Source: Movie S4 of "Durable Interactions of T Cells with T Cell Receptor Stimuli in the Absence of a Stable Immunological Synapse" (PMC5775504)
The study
The authors place freshly isolated T cells on 2D surfaces carrying a T cell receptor stimulus, either everywhere or only in printed spots. They measure whether cells stay in place or move during contact, and how long contact lasts.

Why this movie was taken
It follows a single human naive CD8 T cell on a 20-µm-wide spot of stamped anti-CD3 antibody (OKT3), larger than the 10-µm spots used elsewhere in the study. The glass is also coated with the chemokine CCL21 and the adhesion ligand ICAM1. Left: overlay of transmitted light (DIC) and interference reflection (IRM), with the spot in magenta (fluorescently labelled anti-CD3). The IRM overlay gives the followed cell a darker contrast, to tell it from other cells that pass without close contact. Right: outlines of the followed cell (white) and the spot (magenta). The printed clock (h:min:s) runs from 00:08:00 to 02:06:00, about 2 min per frame. Scale bar 10 µm.

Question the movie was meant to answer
How do the position and shape of the cell change over time relative to the spot, and does it stay in contact with it?

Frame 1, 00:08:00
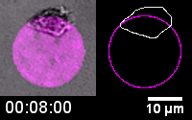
A naive human CD8 T cell is being offered a T cell receptor (TCR) stimulus inside a limited area. OKT3 binds the CD3 subunits of the TCR complex and triggers signalling without any peptide–MHC. Around it, CCL21 acts through CCR7 to promote polarity and motility, and ICAM1 engages the integrin LFA-1 for grip. In other T cell work, TCR signalling activates LFA-1 and drives actin-based spreading. The contact can then become a symmetric, stationary synapse, or stay asymmetric and keep moving as a kinapse. Because this spot is much larger than the cell, the cell could crawl a long way without losing antigen, so the movie can separate staying in contact from staying in place.

At 8 min the cell is already engaged and spread, straddling the spot's rim with more than half of its footprint on OKT3. The footprint is about 15 by 9 µm, wider than a resting naive lymphocyte, and its dark interference contrast indicates membrane close to the glass. Its outline is asymmetric, with an angular margin projecting into the spot. That margin is probably a lamellipodium, but one frame cannot show whether the cell is entering, leaving or holding at the border.

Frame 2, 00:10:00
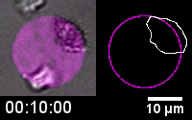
The T cell is crawling while still engaged with OKT3, so TCR triggering has not stopped it. In 2 min its footprint has shifted about 7 µm along the spot's rim, a net speed of roughly 3.5 µm/min, which is a lower bound if its path curved. This looks more like a kinapse than an anchored synapse, with actin-driven protrusion and integrin turnover probably carrying the contact forward.

More of the footprint now lies on OKT3, leaving only a thin crescent outside. The cell may be holding protrusions over antigen and withdrawing those beyond it, though undirected CCL21-driven motility could give the same single step. The contact is more compact, with an irregular inner margin, so it is being remodelled rather than spreading evenly.

A second cell now overlaps the opposite rim but lacks the broad dark contact, consistent with passing without close adhesion. Sharing antigen area is therefore not enough for close contact.

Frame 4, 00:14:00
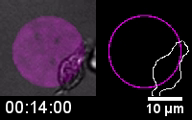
The T cell keeps crawling along the rim of the OKT3 spot without losing contact, which supports the kinapse reading. It moves about 8 µm in the first 2 min and its visible footprint roughly 3 µm in the next 2, curving with the border. About two-fifths of its footprint lies off the antigen midway and more than a third still does at 14 min, while the inner flank stays on the spot. This weakens the idea that protrusions beyond OKT3 are promptly withdrawn. TCR engagement may instead bias the turns, with LFA-1–ICAM1 gripping the surface outside, though chance turning remains possible.

The cell has also stretched to at least 18 µm, with a tapered end behind along the rim and a thin process ahead beyond the spot. That process could be a probing protrusion or a displaced tail, so it does not prove the direction of polarity.

The second cell crosses OKT3 with a broad front and narrow tail, meets the followed cell, and is off the spot by 14 min. The followed cell stays, although crowding could have nudged its path.

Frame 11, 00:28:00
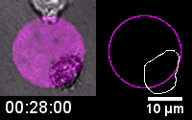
The T cell completes a lap of the OKT3 spot in about 14 min, always in one direction along the rim, and never leaves it in the recorded frames. Straight steps between positions total a little over 50 µm, at least 3.5 µm/min, and the cell is fastest at 14–18 min, covering some 20 µm in 4 min, yet it ends only a few micrometres from its start. Staying in contact is therefore separate from staying in place, which strongly favours a kinapse.

The footprint repeatedly straddles the border, with about half to four-fifths of it on antigen. Such consistent rim-following makes chance turning or a nudge from a neighbour unlikely. Probably a persistent actin-driven front is steered back wherever TCR engagement favours adhesion on one flank, while CCL21 and LFA-1–ICAM1 sustain motility on the other. A stamped edge with different antibody density is another possibility.

The cell alternates between stretched and compact shapes. At 24 min a broad front leads a tapered tail, confirming retained polarity. Other cells cross OKT3 without its broad dark contact, and none displaces it.

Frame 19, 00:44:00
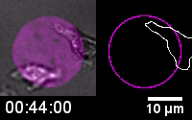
The T cell circles the OKT3 spot again, sweeping one way through about five-sixths of a second circuit in 16 min. Straight steps add up to roughly 40 µm, or at least 2.5 µm/min, so a further quarter hour of TCR stimulation has not arrested it, and every recorded position still touches antigen.

The cell never moves to the centre, where its whole footprint could bind OKT3. This argues against simply maximizing antigen contact. More likely, retention by TCR engagement balances outward motility driven by CCL21 and LFA-1–ICAM1, although a distinctive stamped edge remains possible.

Polarity persists through repeated reshaping: at 38 min a broad front leads a tapered rear along the rim, with about two-fifths of the footprint off antigen. By 44 min the cell is strongly stretched, its front reaching beyond the spot and out of view, while a thin tail and a strip of the body, still more than half of the visible footprint, stay on OKT3. The dark contact there is narrower and fainter even relative to the bare spot, suggesting weakened adhesion. The hidden part leaves open how far it has strayed, but the similar excursion at 38 min did not end contact. Meanwhile, another cell has moved onto the opposite side.

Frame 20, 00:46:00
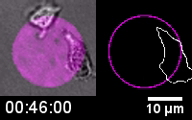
The T cell keeps its hold on the OKT3 spot and extends its contact over it again. Its front now covers antigen up to about 5 µm beyond its earlier margin, mostly ahead along the rim, while its inner flank has moved about 1 µm inward. The share of the visible footprint on the spot rises from a little under three-fifths to about two-thirds, although part of the cell is still outside and cut off by the view. The mottled dark contact is wider than at 44 min but still faint relative to the bare spot, so membrane is only beginning to resettle close to the glass.

The broad end has advanced about 4 µm along the rim and the tapered end has followed by about 3 µm, continuing the same direction of circling with the front–rear axis intact. Probably the tail and inner flank kept TCR and integrin contact while the front strayed, then new actin-driven protrusion took hold on the antigen side.

A neighbour now straddles another part of the rim, with a thin process over the spot and again lacking broad contact. It may be the cell seen at 44 min, having crossed about 16 µm.

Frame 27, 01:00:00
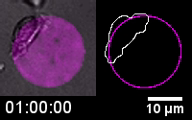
The T cell keeps circling and is still not arrested after nearly an hour on OKT3. It sweeps a little over half a circuit in 14 min, in the same direction, and every recorded footprint lies mostly on antigen with a strip outside. A broad front leads a narrowing rear at 56 and 58 min, so the kinapse keeps its polarity.

Straight steps total about 28 µm, roughly 2 µm/min, against at least 3.5 and then 2.5 µm/min earlier. This hints at gradual slowing, perhaps from accumulating TCR signalling or waning CCR7 responsiveness, though these are coarse estimates.

At 52 min the cell extends a pale, irregular protrusion toward the spot's interior, ahead of its dark contact. This is probably a lamellipodium or ruffle not yet close to the glass. Yet the body follows the rim, so inward probing occurs without being consolidated, which fits opposing pulls at the border.

The earlier neighbour is gone by 48 min; another approaches the front at 60 min without broad contact.

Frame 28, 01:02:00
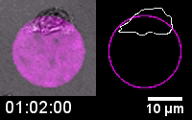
The T cell speeds up again without letting go of OKT3. It advances about 8 µm along the rim in 2 min, roughly 4 µm/min, in the same direction as before. That is a typical pace for its first lap, though short of its fastest early steps of about 5 µm/min. An hour of TCR engagement has therefore not exhausted its motility, but one fast step cannot show whether the gradual slowing I suggested is real.

The rear moves slightly further than the front, about 9 against 8 µm, so the cell shortens from about 18 to 15 µm and its footprint shrinks by roughly a seventh. This fits a stretched tail being released and pulled in, probably by myosin contraction. A blunt front still leads a pointed rear. Pale, ragged membrane at the front of the inner margin is probably a thin lamellipodium not yet close to the glass.

A little over a quarter of the footprint now lies beyond the antigen, slightly more than at 60 min, yet the inner margin stays on it. The neighbour ahead has gone and did not block the cell's path.

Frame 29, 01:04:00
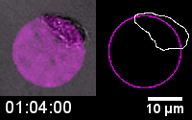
The T cell keeps circling while spreading and settling more closely onto the surface. Its footprint advances about 5 µm along the rim in the same direction, roughly 2.5 µm/min. That is slower than the previous step but above its average over the preceding quarter hour, which fits fluctuating crawling rather than arrest after an hour of TCR stimulation.

The body turns as it goes, so its long axis still follows the curving border, with a broad front ahead of a narrower rear. The footprint grows by about a third, gaining area both on OKT3 and outside it, so nearly a third still lies beyond the antigen. The contact over OKT3 is now broad and dark where much of the inner margin was pale and ragged, a gain beyond the frame's overall dimming. Membrane there has probably settled closer to the glass, perhaps through new TCR and LFA-1 bonds. Pale patches persist at the leading margin, probably lamellipodium not yet attached.

Spreading on both sides of the border at once suggests that OKT3 and the ICAM1/CCL21 surface both support protrusion, so the cell need not withdraw from outside to keep its grip on antigen.

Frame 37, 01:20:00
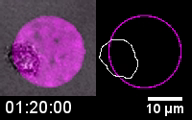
The T cell still circles the OKT3 spot after 80 min without arresting. It sweeps about three-fifths of a circuit in 16 min, in the same direction, and touches antigen at every recorded position. Straight steps total about 30 µm, or at least 1.8 µm/min, with a fast step of about 7 µm between 72 and 74 min. Including the earlier burst, it has averaged about 2 µm/min since 60 min. The cell is therefore slower than on its first lap, which supports gradual slowing, but it is not progressively stopping.

At 66 min one neighbour straddles the rim just ahead and another lies behind, both without broad dark contact. By 70 min they are gone and the followed cell occupies the space ahead.

The cell stretches out to a thin tail between 66 and 72 min, reaching about 18 µm at 68 min, among its most elongated shapes so far, then shortens to about 12 µm by 80 min. Its front–rear axis is now hard to read. Rear contraction probably explains the shortening; a more symmetric synapse is possible, but one compact frame cannot show it.

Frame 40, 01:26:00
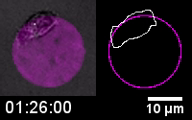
The T cell re-elongates and keeps crawling, so its compact shape at 80 min was a pause in remodelling and not the start of a stationary, symmetric synapse. It sweeps a little under a quarter of a circuit in 6 min, always one way along the rim. Steps of about 3–5 µm average near 2 µm/min, matching its recent pace and showing no further slowing.

The cell stretches from about 12 to nearly 16 µm by 84 min, when its front extends beyond OKT3 while a pointed rear stays on the spot. By 86 min the front has bent back along the border, the rear has drawn forward by roughly 4 µm, and most of the footprint is again on antigen. TCR engagement probably stabilises the flank on the spot and steers the protruding front inward.

The contact now appears as darker zones at front and rear with paler membrane between, perhaps new adhesion ahead of an older rear attachment, though dimmer illumination makes this uncertain.

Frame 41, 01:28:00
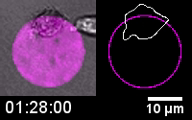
The T cell keeps circling without giving up OKT3, advancing about 3 µm along the rim in the same direction, or roughly 1.6 µm/min, close to its recent pace. Front and rear both move forward by about 4 µm while the cell's shape changes: it broadens from about 7 to 10 µm across and becomes stubbier, at little change in footprint area. This suggests redistribution of contact rather than fresh spreading.

The footprint bulges outward, raising its share beyond antigen from about a sixth to nearly a third, while a rounded inner margin stays on the spot. CCL21 and LFA-1–ICAM1 probably support the outward side while TCR engagement holds the inner one. The separate front and rear contact zones have merged into one mottled patch, so that pattern was transient. A ragged process at the trailing inner corner is probably an unreleased tail.

A neighbour has arrived at the rim just ahead, nearly touching the front and lacking broad dark contact. Crowding might contribute to the broadening, but one frame cannot show it.

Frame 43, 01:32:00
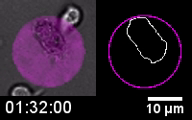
The T cell leaves its rim-following path and crawls inward, bringing its whole footprint onto OKT3. The outer flank withdraws first: the share beyond antigen falls from nearly a third to a sliver by 90 min as the cell rounds to about 12 by 10 µm. The inner margin advances roughly 7 µm in 4 min, while the outer end slows after 90 min, so the cell elongates to about 15 µm and its front passes the level of the spot's centre. Ragged membrane there is probably a lamellipodium.

My earlier view that inward protrusions are not consolidated therefore does not hold throughout. It also shows that guidance by the stamped edge, if present, can be escaped. TCR engagement may now outweigh outward CCL21-driven motility, but the neighbour is another likely cause: nearly touching the front at 90 min, it holds the rim ahead and extends a process over OKT3 by 92 min. Crowding could have deflected the cell. It remains elongated and moving, not arrested.

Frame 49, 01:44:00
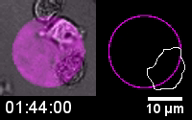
The T cell crosses the OKT3 spot and re-engages the rim on the other side, still a moving kinapse. From 92 to 100 min it covers about 11 µm past the spot's centre, roughly 1.4 µm/min. Its footprint lies wholly on antigen until about 96 min, so full TCR coverage does not arrest it. A broad, ragged front leads a tail that thins by 96 min and is pulled in by 100 min, shortening the cell from about 15 to 11 µm over its two fastest steps (about 4 µm each); myosin contraction probably drives this.

At the rim progress stalls: the cell backs up about 2.5 µm against its former circling direction, then returns, with a quarter to nearly a third of it outside. Outward adhesion to ICAM1 is probably again balanced by TCR retention.

Neighbours flank it at 96 min, so crowding may still influence its path. Another cell shows dark, mottled contact at 100–102 min, so passers-by do not always lack close contact.

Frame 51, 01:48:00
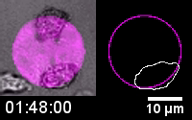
The T cell resumes rim-following and draws its outer flank back onto OKT3, so the stall after its crossing was a pause, not arrest. It moves about 2 µm along the border in each 2 min, near 1 µm/min. This is among its slowest travel, but the steps are too few to show decline. The leading end gains most in the second step, while the trailing end follows by about 2 µm or slightly more each time.

The share beyond antigen changes little at first, then falls from over a quarter to roughly a seventh. The footprint narrows from about 9 to 7 µm at a steady 13–14 µm length, its long axis turning with the rim. TCR retention probably outweighs outward ICAM1 adhesion again, though a neighbour beside the outer flank at 106 min might have contributed.

On the opposite rim, a cell arriving at 104 min probably becomes the one with broad, dark contact by 106 min, still straddling at 108 min. Close border engagement is therefore not unique to the followed cell. Another cell crosses without such contact and is gone by 108 min.

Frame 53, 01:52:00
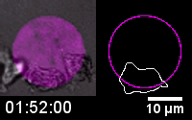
The T cell keeps following the rim of the OKT3 spot the way it was heading at 108 min, still without arrest after nearly two hours. It advances about 2.5 µm in each 2 min, a little over 1 µm/min, which strengthens the case that it is now crawling more slowly than earlier, while keeping antigen contact.

The flank that had withdrawn pushes outward again: the share beyond antigen rises from about a seventh to over a fifth, then roughly a quarter. By 112 min a broad front extends both inward over OKT3 and outward beyond it, while the rear narrows to a small pointed tail. Protrusion is probably divided between TCR-engaged and ICAM1/CCL21-supported sides, although a neighbour abutting the front blurs its boundary.

The cell with broad dark contact on the opposite rim elongates and crosses the spot by 110 min, and is probably the one straddling the rim behind by 112 min. Close contact therefore does not ensure retention at one place for that cell either.

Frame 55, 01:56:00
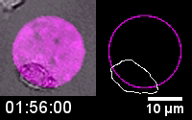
The T cell slows almost to a halt but keeps its grip on OKT3. It advances about 2 µm along the rim in the same direction by 114 min, then its footprint's centre and both ends barely progress along the rim. In the first step it withdraws its pointed tail by about 2.5 µm, probably through myosin contraction, and the share beyond antigen falls from a quarter to about a seventh.

In the second step the cell reshapes without travelling: the outer flank and rear corner push back out until nearly a third lies off antigen, the inner front rises slightly, and the footprint grows by roughly a quarter. Spreading mainly beyond the border, with the antigen side held, suggests protrusion without net displacement, though earlier stalls reversed, so this is not yet arrest.

Crowding cannot easily explain the pause, because the neighbour abutting the front is off the spot by 114 min and none touches OKT3 at 116 min. The neighbour with close contact behind has also gone, so that cell was not retained as the followed one is.

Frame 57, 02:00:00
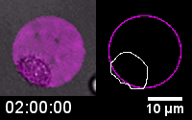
The T cell ends its near-halt without arresting, shifting its contact onto OKT3 instead of losing hold. By 118 min its centre has moved less than 1 µm. The inner margin sinks in near the rear, leaving a broad front and narrower trailing end, so polarity survives the pause. The contact becomes more uniformly dark and mottled, suggesting membrane has settled closer to the glass.

The cell then moves about 2 µm by 120 min, forward along the rim and inward. Its inner margin swells 2–3 µm over antigen while the trailing end pulls in by a similar amount and the outer flank withdraws. The share beyond OKT3 falls from about a quarter to a tenth, and the cell shortens from roughly 14 to 12 µm at nearly constant footprint area. Actin-driven protrusion on the TCR-engaged side probably couples with myosin-driven rear contraction. No neighbour touches the spot, so inward shifts do not require crowding. The rounder shape resembles earlier transient compaction and is not yet evidence of a stable synapse.

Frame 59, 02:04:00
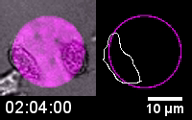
The T cell re-elongates and keeps crawling, so the rounder shape at 120 min was another transient compaction and not a stable synapse. Its centre shifts about 1.4 µm in the first 2 min, then about 2.5 µm in the next, so after two hours on OKT3 it is slower than at the start but still capable of bursts. Whether TCR signalling causes the slowing is not tested here.

The front leads: a lobe first pushes outward past the rim, then a narrow process extends along the border, while the trailing end holds before drawing in by about 2 µm. The cell lengthens from roughly 12 to 16 µm at similar footprint area, with about a fifth now off OKT3. The process lacks the body's dark contact, so it is probably a lamellipodium not yet settled on the glass.

A round, bright cell at the opposite rim at 122 min is probably the one showing broad, mottled contact by 124 min, suggesting rapid spreading after OKT3 engagement. Another cell abuts the followed cell's outer flank, so crowding may contribute to its narrowing.

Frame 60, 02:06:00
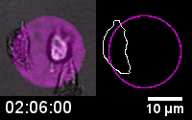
The T cell ends the movie still crawling and still in contact with OKT3. Front, centre and rear each advance about 4 µm along the rim in the same direction, near 2 µm/min, so protrusion and rear release are coupled and the recent slowing is not arrest. It stays about 16 µm long at similar footprint area. Dark, mottled contact now occupies the region its narrow front process had reached, as expected if that protrusion settled; another thin process extends ahead beyond the spot. About a quarter of the footprint is off antigen.

The neighbour on its outer flank has gone, yet the cell remains narrow, so crowding is unnecessary for that shape. The opposite broad contact has disappeared; a bright, rounded cell now sits over the spot and a narrow, textured cell straddles the adjoining rim, and either could be that cell letting go or a newcomer.

Over 118 recorded minutes, the followed cell kept contact without staying in place: a persistent kinapse, probably retained by TCR engagement while CCL21 and LFA-1–ICAM1 sustain movement, though stamped-edge guidance remains possible.

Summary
OKT3 triggers the TCR within the spot, while CCL21 and ICAM1 are known to support T cell motility and adhesion on both sides of its border. Here the naive CD8 T cell behaves as a kinapse: it stays polarised and keeps crawling while holding antigen. Already spread across the rim at 8 min, it makes roughly four circuits in one direction by 88 min, usually straddling the border with about half to four-fifths of its footprint on antigen. At 90–100 min it crosses the spot, lying wholly on OKT3 until about 96 min, then, after a brief backward step, resumes rim-following in the same rotational direction, for nearly five turns in all. Net speed falls from about 3.6 µm/min in the first 20 min, with steps near 5, to about 2 at 46–80 min and about 1 at 100–112 min. It almost halts at 114–118 min, then recovers to 2 µm/min in the last step. Stretching and compaction alternate, consistent with actin-driven protrusion and myosin-driven rear retraction. TCR engagement probably retains the cell, and may slow it, but the movie tests neither.

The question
The movie answers this clearly for this cell. Its position changes continually, from one side of the rim at 8 min, to others at 46, 86, 108 and 126 min, with a crossing at 90–100 min. Its shape varies from compact (about 11 by 9 µm at 100 min) to stretched (about 18 µm at 14, 38 and 68 min), usually with a broad front and narrower rear. Some footprint touches OKT3 in every recorded frame, so contact lasts at least 118 min without staying in place. Brief losses between 2-min frames cannot be excluded, and the true duration is unknown because contact began before and outlasted the movie. Why it is retained is not answered.

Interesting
1. The cell keeps one rotational direction for nearly two hours, even after crossing the spot. This could reflect stable front–rear polarity steered by the border, or intrinsic chirality. Persistence is certain; chirality is very uncertain from one cell, and in the study's movie of a cell on a 10-µm spot the cell shifts from side to side without such sustained rotation. Score direction in many cells, and perturb actin or microtubules.

2. The cell straddles the rim and seldom enters the interior. Antigen retention may balance outward motility, or the stamped edge may differ. The preference is clear, its cause is not. Measure OKT3 density across the edge, use graded borders, omit CCL21 or ICAM1, and stamp non-stimulatory antibody.

3. Most neighbours cross without close contact, and some make broad, dark contact yet leave within minutes (for example, between 106 and 116 min). In related work with the same ligands, only about one in ten encounters of a human naive CD8 T cell with a spot led to arrest (PMC6643047). T cells may differ in TCR triggering or LFA-1 activation, or arrive in different states. I am moderately sure of the difference, less of identities between frames. Track labelled cells with calcium and LFA-1 activation reporters, comparing signals with dwell time.

